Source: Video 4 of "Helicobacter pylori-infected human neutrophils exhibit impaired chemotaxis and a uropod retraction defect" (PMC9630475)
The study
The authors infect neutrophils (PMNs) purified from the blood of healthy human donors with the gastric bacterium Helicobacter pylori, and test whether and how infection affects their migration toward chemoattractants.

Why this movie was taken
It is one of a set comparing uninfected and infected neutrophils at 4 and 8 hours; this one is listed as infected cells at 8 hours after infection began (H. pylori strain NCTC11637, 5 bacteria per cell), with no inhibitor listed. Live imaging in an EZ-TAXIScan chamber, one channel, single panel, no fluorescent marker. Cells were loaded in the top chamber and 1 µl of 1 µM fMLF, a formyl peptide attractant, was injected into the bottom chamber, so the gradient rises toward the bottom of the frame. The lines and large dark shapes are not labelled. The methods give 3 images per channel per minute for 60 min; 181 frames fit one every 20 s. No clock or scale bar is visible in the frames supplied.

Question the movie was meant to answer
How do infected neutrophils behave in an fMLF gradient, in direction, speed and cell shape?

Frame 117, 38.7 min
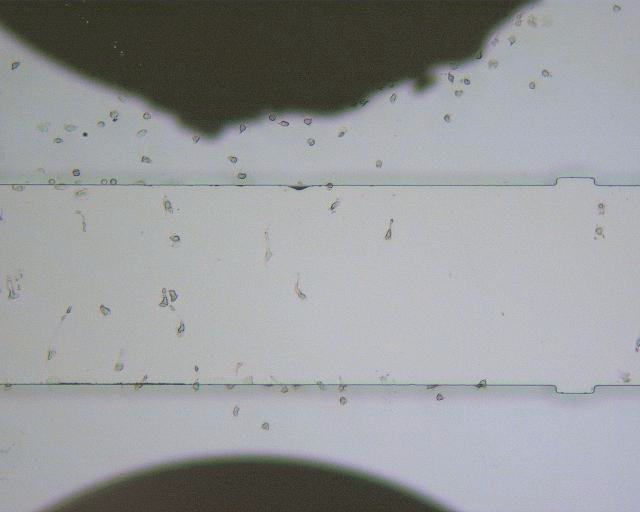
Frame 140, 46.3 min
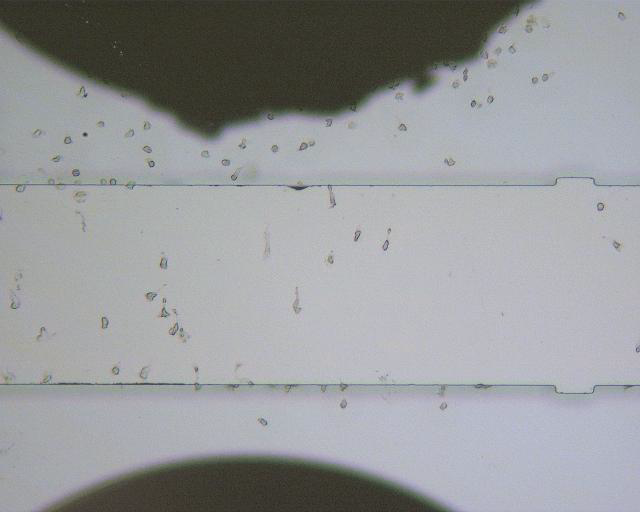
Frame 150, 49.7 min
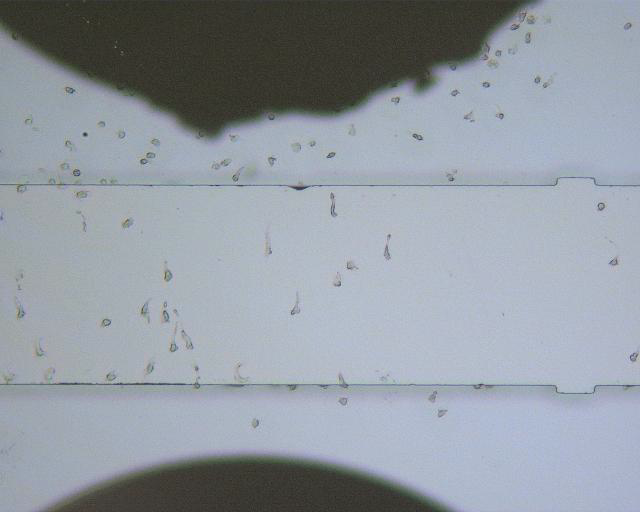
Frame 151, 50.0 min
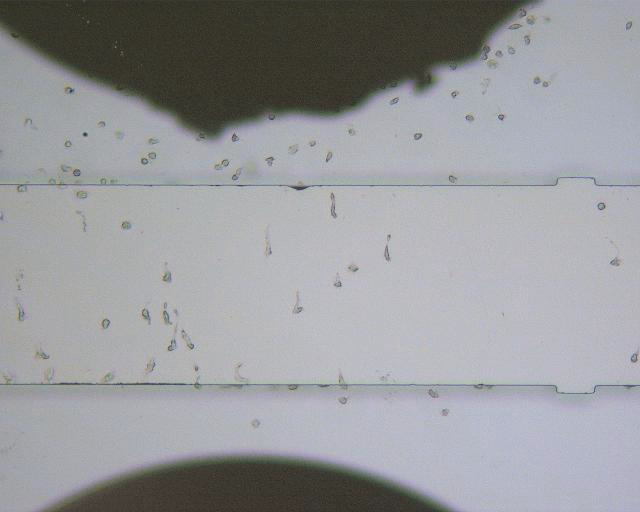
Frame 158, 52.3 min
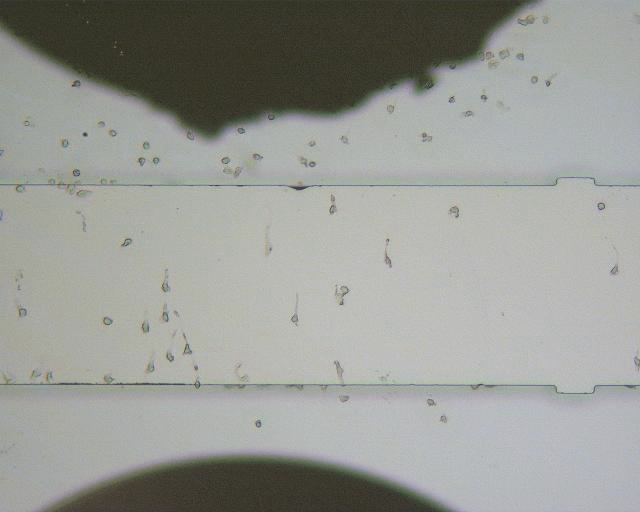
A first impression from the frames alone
A stretched cell lets go at its front and retracts toward its anchored rear. Seen (notes 6 and 7): the cell straightens up-gradient, its front draws out a thread about 60 µm long, then between 39.3 and 40.3 min the front springs back about 25 µm down-gradient and rounds up. The rear is drawn in only by about 45 min. Established: migrating neutrophils normally release the rear. Inference: tension can break whichever attachment is weaker, so some infected cells may combine strong rear adhesion with weak front adhesion. The cell stretched at the entrance also shortened from both ends at 50-51.3 min, a second, weaker case.

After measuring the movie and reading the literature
Tethered neutrophil's front pulls back toward its tail
One stretched white blood cell with a held tail drew its front back about 25 µm in a minute, then advanced again and gathered into one body; single similar events in an uninfected cell and a drug-treated infected cell show infection is not required, and the cause is untested.

First, the limits. The proposed cause, weak front and strong rear adhesion, needs adhesion or traction measurement and faster imaging; neither exists here. The comparison with uninfected cells came out against an infection-specific reading: I verified one event in each 8 h movie (Videos 4 and 3), so no excess is shown.

What is seen is one cell. With its tail end steady to about 1 px, its front, 60 µm away, drew back about 25 µm between 39.3 and 40.3 min (frames 119-122). Drift was negligible. The withdrawal covered at least two 20 s intervals, averaging 25 µm/min and peaking near 16 µm in one interval, no faster than these cells crawl. "Springs back" is therefore not shown. The body spread first and became compact later, then advanced in a new direction. The ends merged by about 45 min.

The anchored end had earlier been the leading end: between about 22 and 27 min the trailing body passed it and became the front. Two joined cells are unlikely, because two cells entered the preceding tangle, one left, and the remaining pair became one cell-sized body, but the tangle is unresolved. The second case offered, at the entrance, is a front shortening of 5 px (6.5 µm) without rear movement.

Across six movies I accept three events, one each in Videos 4, 3 and 10. The uninfected one, a 16 µm withdrawal, looks like a cell reversing along its tether. The blebbistatin-treated infected one moved 17 µm and re-extended, hinting that strong myosin contraction is unnecessary, though drug action in that cell is unknown. Videos 1, 2 and 12 gave none. The detector misses gradual events, so these are examples.

The paper reports the stuck tail and elongation (Fig 1), and myosin, RhoA and ROCKII at the front (Figs 4, 9), which keeps active front contraction as a serious rival. Its adhesion assay found no significant change, though infected means were higher (Supplementary Fig 7A), so stronger adhesion is not excluded. I did not find front withdrawal reported. The nearest opened study, in HL-60 cells, shows stretched competing fronts weakening until one retracts (PMC10150694); what remains here is a front losing to a held tail in one primary cell. A tug-of-war is the likeliest account, its force undetermined, and interest is modest.

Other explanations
1. Active front contraction or repolarisation alone (about 25%). For: Figs 4 and 9 show RhoA, ROCKII and phosphorylated myosin IIA at the front of 8 h infected cells; rate within crawling range; body spreads before rounding; new direction afterwards; Video 3 resembles reversal. Against: Video 10 event under a myosin inhibitor (1 cell, drug activity unmeasured).
2. Front adhesion breaks and the cell recoils passively (the first reader's version; one form of the best explanation, about 15 of its 60 points). For: held rear, shortening. Against: at least two 20 s intervals, prompt re-extension, no adhesion measurement.
3. Two cells joined by a thread (about 10%). For: similar-sized ends at 76-86; the tangle at 53-57 is unresolved. Against: two cells entered it, one left with its own tail, and the remaining pair merged into one cell-sized body.
4. Drift, focus or compression artefact (below 3%): drift no more than 0.2 px; rear bead steady. The pale look at 120-122 could partly be focus.

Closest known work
PMC10150694 (opened at passages; nearest for the event): HL-60 cells with two fronts split by an obstacle stretch, fronts weaken, one stalls and retracts. Same: stretch followed by front loss. Left as new: the opponent is a held tail rather than a second front, in a primary human cell in a gradient; 1 infected cell, with two looser parallels.
PMC9630475 (source, opened): same cells, stuck uropod and elongation; front withdrawal not found.
PMC3808352 (opened at passages): filamin-A-null mouse neutrophils with unretracted tails and increased adhesion; cites MLCK-inhibited cells with anchored tails. Front withdrawal not found in the passages read.
PMC4900667 and PMC11795228: search abstracts only, not opened; membrane tension limiting front actin, and RhoA/ROCK at the leading edge.

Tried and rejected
Centroid detection: a check returned nothing; a check missed the known event, so its counts (6 hits each in Videos 4, 3 and 2; 23 in Video 12; 11 in Video 10) were discarded. Tip detection found the known event as its only hit in Video 4. All hits: Video 4, 1 (1 accepted); Video 3, 2 (1 accepted); Video 2, 0; Video 1, 1 (0 accepted; cell passing residue near others); Video 12, 7 (0 accepted, faint threads); Video 10, 5 (1 accepted; two others, at frames 99 and 142, ambiguous). About 4,000-6,500 tip-frames per movie. It misses gradual withdrawals (frames 88-94) and I judged hits unblinded, so no rates are claimed. My first figure for the entrance cell (1-2 px) was wrong; measured 5 px. A check montage was cropped too low. Videos 5-9 and 11 not opened.

